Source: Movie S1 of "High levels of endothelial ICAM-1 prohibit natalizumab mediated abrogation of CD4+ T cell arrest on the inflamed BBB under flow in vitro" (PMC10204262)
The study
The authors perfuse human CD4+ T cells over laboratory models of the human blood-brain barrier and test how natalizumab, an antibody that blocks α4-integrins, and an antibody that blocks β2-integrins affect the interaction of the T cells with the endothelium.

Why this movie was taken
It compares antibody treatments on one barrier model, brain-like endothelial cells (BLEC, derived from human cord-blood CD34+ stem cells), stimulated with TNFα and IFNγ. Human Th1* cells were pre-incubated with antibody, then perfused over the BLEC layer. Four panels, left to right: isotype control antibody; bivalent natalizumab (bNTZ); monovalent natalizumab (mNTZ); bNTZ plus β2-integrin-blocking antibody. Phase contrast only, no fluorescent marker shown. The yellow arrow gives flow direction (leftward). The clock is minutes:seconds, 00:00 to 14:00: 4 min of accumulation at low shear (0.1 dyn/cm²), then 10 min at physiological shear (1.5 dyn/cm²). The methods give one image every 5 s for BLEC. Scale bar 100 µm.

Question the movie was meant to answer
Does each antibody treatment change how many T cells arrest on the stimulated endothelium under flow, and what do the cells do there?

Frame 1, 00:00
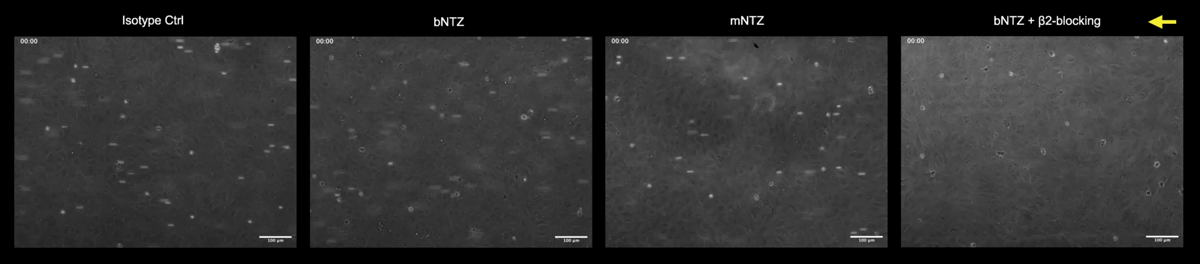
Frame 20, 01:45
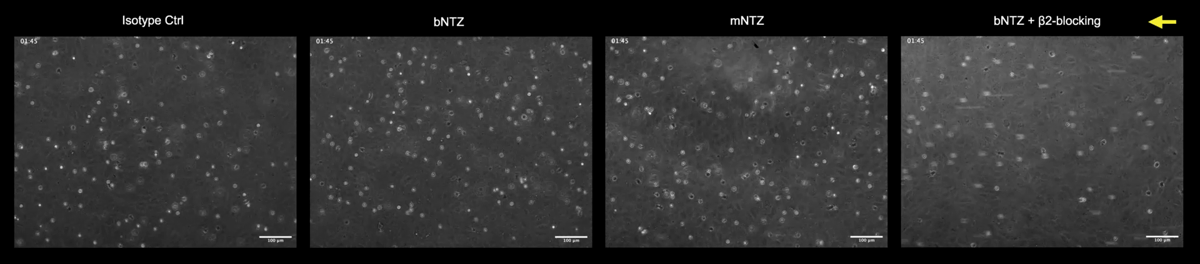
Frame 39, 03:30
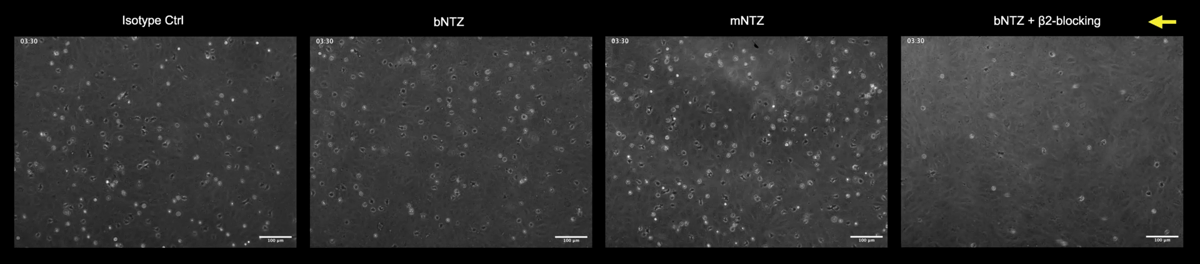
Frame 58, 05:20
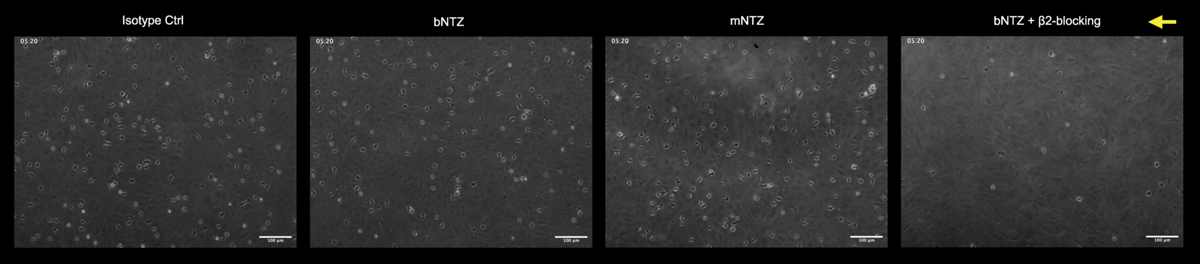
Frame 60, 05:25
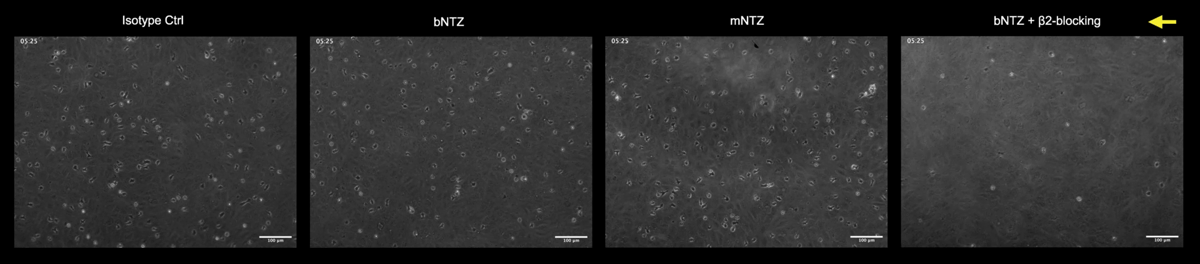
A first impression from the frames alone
Double-blocked T cells fail at capture, before shear rises, although dozens pass over the endothelium. Seen: T cells are plentiful from 00:15 to about 02:30, yet the number of bodies holding their place barely rises above the roughly two dozen present at 00:00. The bNTZ panel gains about 90-100 held cells by 03:30. Established: β2-integrins are usually credited with firm arrest and crawling, while α4-integrin or selectins take much of the early capture. Inference: on BLEC with α4 blocked, β2-integrins appear to support the first lasting hold itself, not only later resistance to shear. Longer streaks and early loss of supply in this panel weaken the claim.

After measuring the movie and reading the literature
Double-blocked T cells rarely stay, even in slow flow
In one recording of T cells with both α4- and β2-integrins blocked, far fewer cells settled on a model brain-vessel layer during the slow-flow phase (25 new holds, by an over-counting measure, against 126 with only α4 blocked), so the known loss of adhesion is visible before the flow is raised.

What is missing comes first. The movies contain no matched-flow, matched-input comparison, no β2-only BLEC panel, no second BLEC recording and no imaging faster than 5 s. The cause and the failing step are therefore inferred.

The count is seen. In one field per treatment, held bodies in the bNTZ panel rise from 17 to 129 during low shear. In the double-blocked panel they go from 21 to a peak of 34 and stand at 30 by 04:00. New holds are 127 against 25. Eye inspection of median images gives only about five or six new holders for the double block, so the detector over-counts there.

Lack of cells does not explain it all. Up to 01:35 the sampled moving spots total 215 in the double block and 268 in bNTZ, yet new holds at 01:45 are 17 against 65, about a third per moving spot. After 02:30 supply collapses and the later flat count says little.

Flow is only partly settled. The double-blocked panel has far more long streaks. Moving cells in it and in bNTZ share a displacement peak of about 60-100 px per 5 s, but bNTZ also has slower moves, and isotype and mNTZ gave no peak. A longer exposure could explain the streaks; this was not verified.

Other movies cut both ways. On VCAM-1/ICAM-1 coatings, 3-15 of 265-430 visible double-blocked cells are held before shear, against 343-355 held in isotype. On HBMEC the double block reaches 140 holds against 178 in bNTZ. On EECM-BMEC only β2 block is shown: 15-29 held, against up to 164 in bNTZ. Thus one of the two movies with the same double block repeats the result.

The first reader's 'capture' is too strong. Brief stops over one interval are not fewer in the double block (about 49 excess near-zero pairs, against 28 in bNTZ), though texture may contribute. Failure to stabilise a hold fits at least as well. β2-integrins can support holds when α4 is blocked, but they are not uniquely needed: β2 block alone leaves BLEC arrest normal (Fig 1E).

The paper already reports the shear-resistant endpoint and the partial HBMEC effect. A review from the same group describes ICAM-1/VCAM-1-dependent arrest and low-shear accumulation. I found no plotted accumulation-phase count in what I read. What remains new is a low-shear time course from one BLEC recording, a modest refinement.

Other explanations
1) Faster or different flow in the double-blocked panel (about 15% as main cause): for, many long streaks, and bNTZ has a slower component that the double block lacks at that strength, while isotype and mNTZ flow could not be measured; against, a shared displacement peak with bNTZ, the double-block peak still near -82 px in frames 31-45 when streaks are gone, and bNTZ streaks staying at 12-14 px or less even after shear rises. Unequal exposure would reconcile these but is inferred; exposure time is not in the Methods passage read. 2) Poor supply (about 10% as main cause; contributes after 02:30): for, 215 against 268 moving spots early and nearly none late; against, holds already differ 17 to 65 by 01:45 and Movie S4 has full supply. 3) Cells too high to touch: for, the long streaks; against, many sharp near-wall spots. Not separately tested. 4) Detector bias from panel focus or brightness: median images agree in direction; per-cell validation was not done. 5) Brief tethers missed by 5-s imaging: not excluded and partly suggested by the near-zero pairs in a check. This affects the step, not the count.

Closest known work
Nearest opened: PMC10204262, the source: same cells, antibodies and movie; reports the shear-resistant endpoint. Next opened: PMC3560242, the same group's methods review: T cell arrest on mouse brain endothelium is mediated by ICAM-1 and VCAM-1, arrested numbers rise constantly during low-shear accumulation, and physiological shear washes off unbound cells; mouse cells and knockouts, no double antibody block on BLEC. Its list names Coisne 2009 ('Natalizumab blocks adhesion but not initial contact of human T cells...') and Vajkoczy 2001 (α4-VCAM-1 capture); titles only, neither opened. Coisne's title shows that contact and adhesion can separate, the same distinction left open here. PMC6527389 seen as abstract only. Left as new: only the low-shear time course of the known BLEC effect, in one recording.

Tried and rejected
Streak length as a direct speed measure: set aside because displacement disagrees. Intensity cross-correlation: no clear peak in isotype, bNTZ or mNTZ. Point-pair displacement against a 30-60 s lag control found bNTZ but not isotype or mNTZ, so their missing peak is not read as slow flow. A hand estimate of passing cells in my first draft (1-2% against 15-20%) mixed eye counts with detector counts and assumed one speed; withdrawn in favour of 17/215 against 65/268. First EECM-BMEC count was invalid because images repeat three times; redone. A background script returned nothing. Not run: a chance-match control for held counts in the crowded movies, which can only inflate the low counts.

